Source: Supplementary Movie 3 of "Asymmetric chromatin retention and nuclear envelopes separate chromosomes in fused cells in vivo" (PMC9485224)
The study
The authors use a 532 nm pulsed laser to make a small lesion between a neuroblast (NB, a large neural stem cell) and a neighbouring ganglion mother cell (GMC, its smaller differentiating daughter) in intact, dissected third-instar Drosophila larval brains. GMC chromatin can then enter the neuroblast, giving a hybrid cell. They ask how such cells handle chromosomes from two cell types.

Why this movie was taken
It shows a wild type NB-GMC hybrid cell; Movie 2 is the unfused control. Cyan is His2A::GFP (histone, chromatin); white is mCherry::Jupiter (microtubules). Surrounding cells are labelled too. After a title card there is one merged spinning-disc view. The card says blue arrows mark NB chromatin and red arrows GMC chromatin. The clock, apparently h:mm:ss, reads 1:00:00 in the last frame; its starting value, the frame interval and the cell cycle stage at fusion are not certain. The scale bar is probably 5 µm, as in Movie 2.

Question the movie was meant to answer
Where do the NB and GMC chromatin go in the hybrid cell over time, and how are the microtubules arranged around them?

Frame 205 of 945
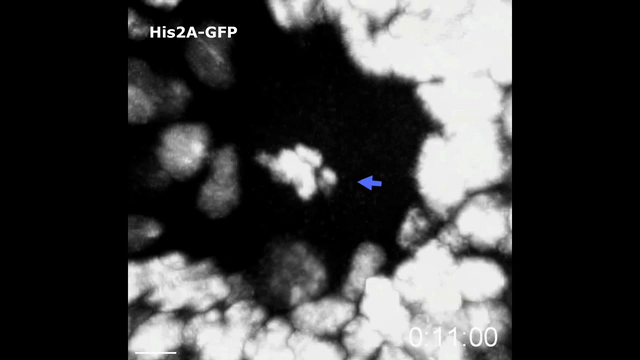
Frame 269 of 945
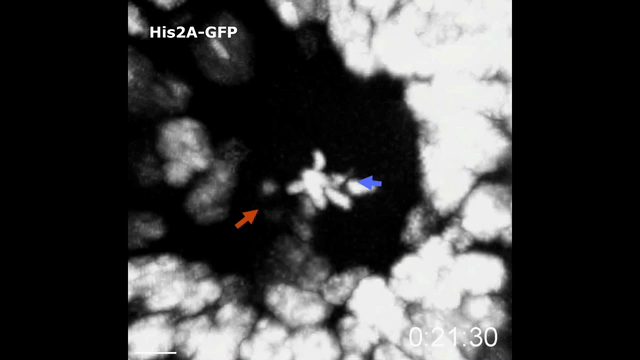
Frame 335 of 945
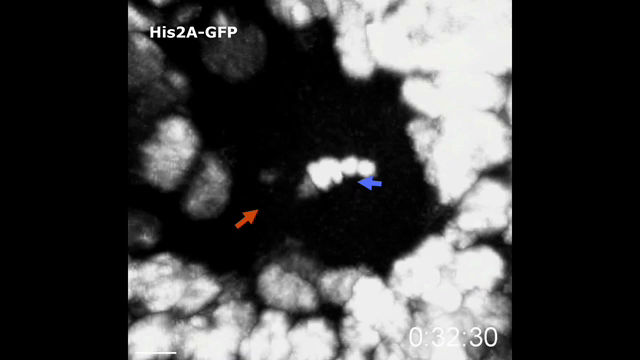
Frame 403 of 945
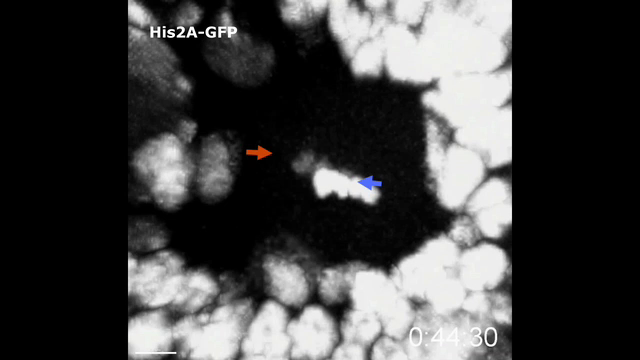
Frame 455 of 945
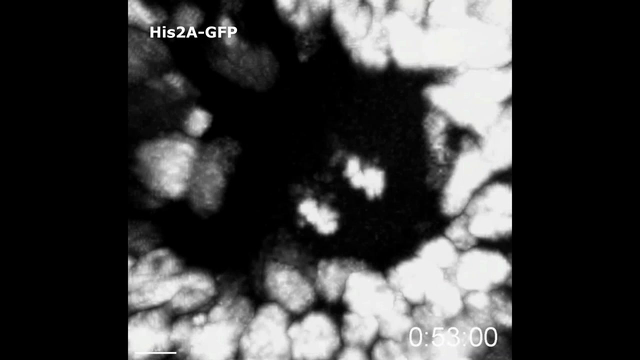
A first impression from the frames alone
GMC and neuroblast chromatin touch and turn together for over 30 minutes without mixing, which suggests a physical barrier between them. Seen: the arrow-marked GMC chromatin reaches the neuroblast chromosomes by about 21:30. It lies against one end of the plate from about 32:30 and turns with it until about 51:00, but stays a separate dim lump. In the merged view a second microtubule array runs along the flank, with GMC chromatin in the cleft between the third pole and the main spindle. Established: chromosomes sharing mitotic cytoplasm are usually gathered onto one spindle, and fly neuroblasts keep envelope sheets around their chromosomes in mitosis. Inference: each set may remain wrapped in its own envelope or membrane remnant, so each set has its own microtubule compartment and they cannot mix. Different kinetochore or centrosome linkage is the main alternative.

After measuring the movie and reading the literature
Two fused cells' chromosomes touch without visibly mixing
In one fly neural stem cell fused with its daughter, the daughter's faint chromosomes lay against the stem cell's bright ones and slowly turned with them for about 20 minutes without visibly blending; this is the source paper's own main result, and what kept them apart in this cell was not tested.

The cause of the separation cannot be tested in this movie: it has no membrane marker, no tagged GMC histone and no volumes, and the neuroblast plate is at the display ceiling, hiding anything inside it.

What is seen, in one cell: a dim histone lump lies beside the bright neuroblast plate at 43 of 43 time points from 30 to 51 min, at four threshold settings. It is far brighter than the plate's blur on the other side. Plate and lump direction turn together (r = 0.92, 39 time points, 32-51 min; 0.63-0.83 within halves). Step-to-step changes correlate only weakly (0.24), so this is a shared slow rotation.

Several measurements narrow the first reader's account. The GMC chromatin arrives as two or three bodies, and the first to touch is not the arrowed one. Sustained contact with turning lasts about 20 min. No dark gap separates the sets; they are joined above 50 grey in 41-42 of 43 time points. The chromatin sits in a microtubule cleft only at 43-50 min, 8 of 13 sampled time points. The lump shrinks at 50-51 min, and at anaphase dim patches ride on both separating sets.

Side-by-side contact repeats in both other histone hybrids opened (3 of 3 cells in all), and is absent in the unfused control. In a centromere movie, clusters converge at metaphase, and the paper finds them indistinguishable about 10 min after envelope breakdown on average (n = 9). In one lamin movie, two shells are distinct, then fade between 15:50 and 20:00. That fading coincides with the cell's own late metaphase and anaphase, so it neither proves nor excludes an envelope here.

The finding is the paper's own. Its title and abstract state the conclusion. This very cell is Fig. 1b, Supplementary Fig. 3b and Fig. 7a, and Fig. 6b gives the envelope imaging. The authors claim the barrier only until metaphase; a referee called it a correlation and asked for membrane imaging. Opened precedents are persistent neuroblast envelopes (PMC8491657) and worm zygotes in which undissolved lamina keeps parental sets apart (PMC7544505).

My inference for this cell, about 60%: attachment to a GMC-derived pole keeps the sets side by side, with envelopes helping early. Against it, asl hybrids without proper dual spindles also keep sets apart until metaphase. Nothing of weight is left as new. One inconsistency: Fig. 1b labels this an interphase fusion, Supplementary Fig. 3b a prophase fusion.

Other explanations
1. Continuous envelope or membrane sheet to anaphase in this cell: about 25%. For: lamin shells in 1 of 1 lamin hybrid movie; persistent membrane in unfused neuroblasts. Against: scattered GMC bodies; no gap; the authors cannot tell after late metaphase. Untested.
2. Apparent non-mixing from display clipping and projection, with some dim chromosomes already in the plate: about 15%. For: plate at ceiling, bridge at 41-42 of 43 time points, lump shrinks at 50-51 min; Cid clusters in wild type hybrids become indistinguishable about 10 min after NEB on average (n = 9). Against: a distinct dim lump at 43 of 43 time points. Untestable here.
3. GMC chromatin incompletely replicated, damaged or poorly condensed: possible contributor to either. Authors give no reason for the dimness. Untested.
4. Asymmetric centrosome-chromatin retention: the paper's other mechanism; acts in interphase and early mitosis (Fig. 5, Supp. Fig. 7), so less likely to hold sets apart late in this cell. Untested here.

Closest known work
Nearest: PMC9485224 (source; opened): same cell, same observation, same envelope interpretation with lamin imaging. Left as new: only the measured slow co-rotation and the late duration in one cell, plus the scattered GMC bodies; none changes the conclusion.
PMC8491657 (opened, passages): fly neuroblasts keep membrane and lamina around the spindle through mitosis, diffusion barrier lost; unfused cells, one set.
PMC7544505 (opened, passages): C. elegans zygotes, lamina that cannot disassemble physically separates parental sets during segregation; causal test, different organism.
PMC8563290 and PMC12239628: search abstracts only; dual spindles in bovine zygotes; parental chromosome arrangement in Drosophila.

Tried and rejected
Plate blur as the lump: rejected. Repeated or spliced frames: rejected. Threshold dependence of the angle result: rejected, four settings agree. Rigid co-rotation: not supported (r = 0.24). Arrow mask as cause of lump shrinkage at 50-51 min, which I first suspected: not supported, zero masked pixels nearby. Chromatin in the cleft throughout 39-51 min: rejected, only 43-50 min. Using Movie 14 lamin timing to exclude an envelope in this cell: withdrawn, confounded by cell cycle stage. Dim chromosomes inside the plate: untestable. Scale-bar measurement failed; legends disagree (3 µm; 5 µm in Fig. 1b), so distances stay in pixels.

